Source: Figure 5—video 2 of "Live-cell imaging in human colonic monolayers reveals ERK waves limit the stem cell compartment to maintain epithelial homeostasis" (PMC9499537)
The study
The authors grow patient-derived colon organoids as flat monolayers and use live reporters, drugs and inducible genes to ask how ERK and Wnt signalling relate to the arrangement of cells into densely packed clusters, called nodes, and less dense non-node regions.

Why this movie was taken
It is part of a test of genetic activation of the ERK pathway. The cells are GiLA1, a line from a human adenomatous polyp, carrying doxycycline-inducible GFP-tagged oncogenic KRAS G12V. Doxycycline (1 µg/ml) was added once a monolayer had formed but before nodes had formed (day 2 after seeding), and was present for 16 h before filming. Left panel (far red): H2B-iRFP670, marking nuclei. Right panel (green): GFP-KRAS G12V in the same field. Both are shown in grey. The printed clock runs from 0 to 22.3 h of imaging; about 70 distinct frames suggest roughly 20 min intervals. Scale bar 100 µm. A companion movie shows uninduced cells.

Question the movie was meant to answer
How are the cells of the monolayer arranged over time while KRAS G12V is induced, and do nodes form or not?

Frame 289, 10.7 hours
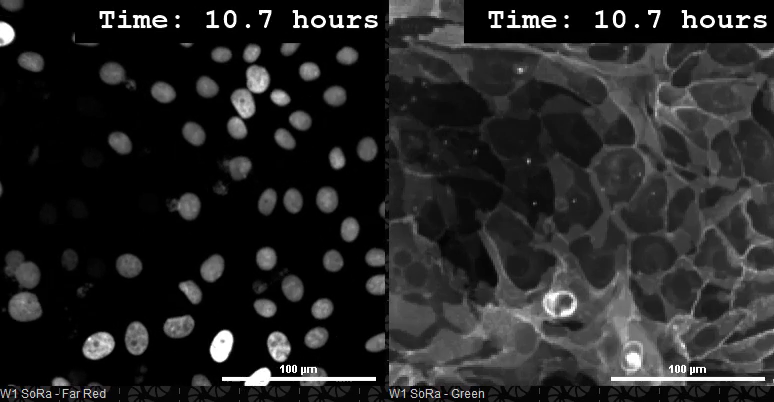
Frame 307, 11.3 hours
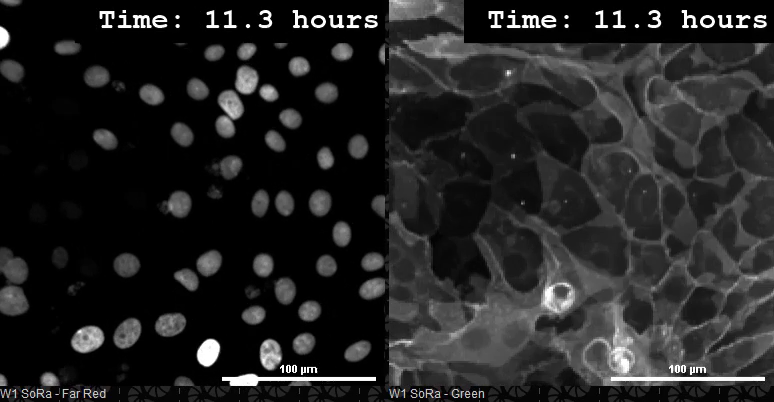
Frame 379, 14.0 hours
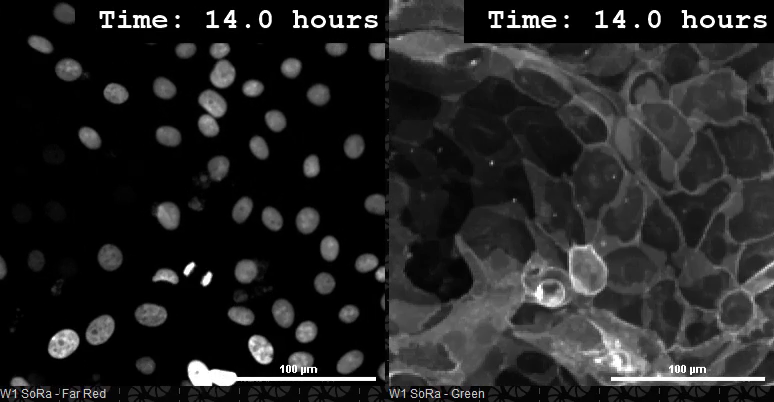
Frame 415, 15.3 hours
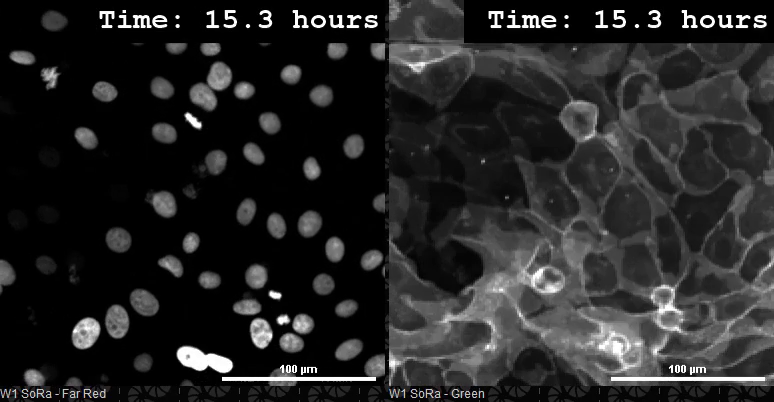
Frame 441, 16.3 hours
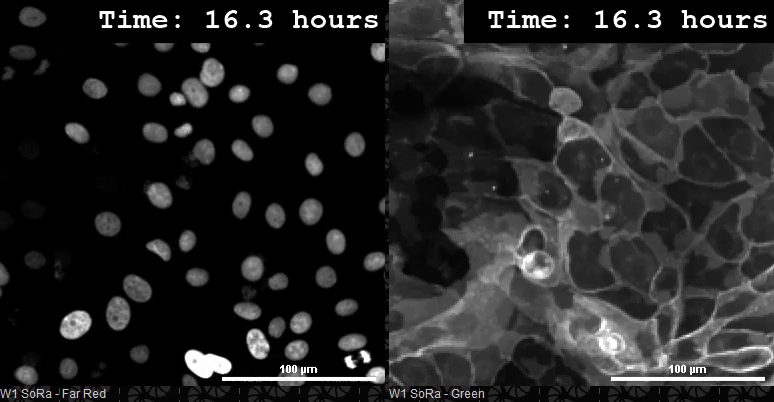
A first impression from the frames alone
KRAS-GFP-rich cells become concave interstitial bands while low-GFP neighbours become rounded islands. Frames show mostly thin polygonal borders early. From about 10 h, and strongly at 17-22 h, broad angular GFP-rich cells with concave edges fill the spaces between convex, smooth-edged dark cells. In other epithelia, RasV12 cells among normal cells are often compacted, repelled or extruded. Here the high expressers seem to be the spreading, wetting phase. Inference: KRAS dose differences create unequal cortical tension or adhesion, and this mosaic geometry, rather than uniform spreading, may help prevent node packing. A competing explanation is that overlapping lamellae show up only because they carry more GFP.

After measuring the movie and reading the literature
Bright KRAS bands may be overlapping cell margins
In human colon cell sheets making fluorescent oncogenic KRAS, about two thirds of the bright angular patches between darker rounded areas have no nearby cell as bright as themselves, so they are better read as flat edges of neighbouring cells lying over one another than as separate high-KRAS cells, while the remaining third could be bright cells.

The decisive tests, a z-stack, an independent membrane label and an uninduced sheet with visible margins, do not exist for this movie. What follows is limited by that.

As KRAS G12V-GFP accumulates, the colon sheet comes to look like dark, often rounded islands in a bright angular network. The first reader took the network to be high-KRAS cells spreading between rounded low-KRAS cells. The pattern is real, but its late onset is overstated. Contrast-scaled patches already exist at frame 1, and their area share is flat, 0.22 to 0.21; a second measure rises only from 0.15 to 0.20, while GFP doubles.

Are the bright patches cells? My first test counted nuclei inside patches and found almost none late (198/209 nucleus-free). It failed its control: it also found no nuclei in an area with visibly bright nucleated cells (0/67), because GFP over a nucleus is only 0.74 of that around it. I withdraw it as proof. A fairer test asks whether any adjacent nucleus is surrounded by GFP close to the patch level. Late, 81/267 patches (36% of area) have such a cell and 186/267 do not; for large patches 55/130 do. The same patches recur between frames; single late frames give 5/28, 9/29 and 7/24. So about two thirds have no owner of matching brightness, and one third may be bright cells. At least one such cell, concave and nucleated, is plain in the upper right.

The likeliest source of the ownerless patches is overlap of flat margins, two GFP-coated layers adding up. Late patches measure 0.91 of the sum of their two nearest cells, but shuffled patches come close, 65% against 53% within 15% of the sum. Patches rearrange faster than nuclei, Jaccard 0.38 against 0.65 at about an hour. Steps in GFP across nuclei are visible, but fall from 82/248 to 34/213. A single cell's thin margin looking brighter than its thick centre is not excluded. I put overlap as the main cause at about 65%.

The wetting idea lacks support: GFP goes with slightly closer nuclear spacing, not wider. Tension, adhesion, junction curvature and any role in preventing nodes are untested.

The source paper uses the movie only for lack of nodes; Fig 5G shows similar bands without comment, as far as I could see nothing in Fig 5 supplement 1 or the reporting form treats them. Overlapping cryptic lamellipodia, seen through mosaic labels, are known in MDCK sheets (PMC8784505), and RasV12 basal protrusions are described when EphA2 signalling is lost (PMC6548300). What remains new is a probable further instance in one field of one movie, of modest interest.

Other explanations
(1) High-KRAS cells spreading between rounded low-KRAS cells (the reader's): about 20% as the main account. For: 81/267 late patches could belong to a bright cell; at least one clear bright, nucleated, concave cell upper right at frames 541-603. Against: 186/267 have no such cell; GFP correlates with closer, not wider, nuclear spacing (rho -0.36, -0.35, -0.30 at frames 289, 459, 603; n 37, 40, 40; p 0.03, 0.03, 0.06) and not with nuclear area. Unequal tension or adhesion: untested. (2) Cell-shape/optical effect: GFP is lower over and near thick nucleated centres (nucleus/ring 0.74), so thin margins of one cell may look brighter than its centre in one optical plane; about 13%, not separable from overlap here. (3) Display brightness explains much of the apparent late onset (flat area share) but not the patches. (4) Dim-H2B cells: at x10 H2B gain three late frames show only debris and nuclear edges in patches; about 2%.

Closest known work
PMC8784505 (opened), the nearest: MDCK cells with mosaic LifeAct-mCherry/EGFP; cryptic lamellipodia beneath neighbours are scored as areas where two cells' signals overlap, and they grow and shrink. Same: a mosaic label revealing overlap of margins in a joined sheet. Differs: two colours make overlap unambiguous; kidney; no oncogene. Left as new: only the probable occurrence in KRAS G12V human colon monolayers. PMC10173786 (opened): separates junctional lamellipodia from basal cryptic ones (citing Ozawa 2020, not read). PMC6548300 (opened): RasV12 MDCK cells beside normal cells round up and contract, but spread, intermingle and form basal protrusions when ephrin-A/EphA2 signalling is lost; differs because all cells here were given doxycycline and vary in level. PMC6220176 (abstract only): protrusions trigger ERK pulses.

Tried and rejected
Nucleus-free patch counts: withdrawn as proof after the positive control failed. Share of the perinuclear ring inside the patch: failed hand-picked controls. Uninduced movie as geometry control: no GFP. ERK-KTR movies: margins unresolved. Dim-nucleus explanation: rejected. Higher GFP means more spread: not found, weakly the opposite. Guessed id PMC10623924 was irrelevant. Searches gave no report of KRAS-dose bands or margin overlap in colon organoid monolayers.

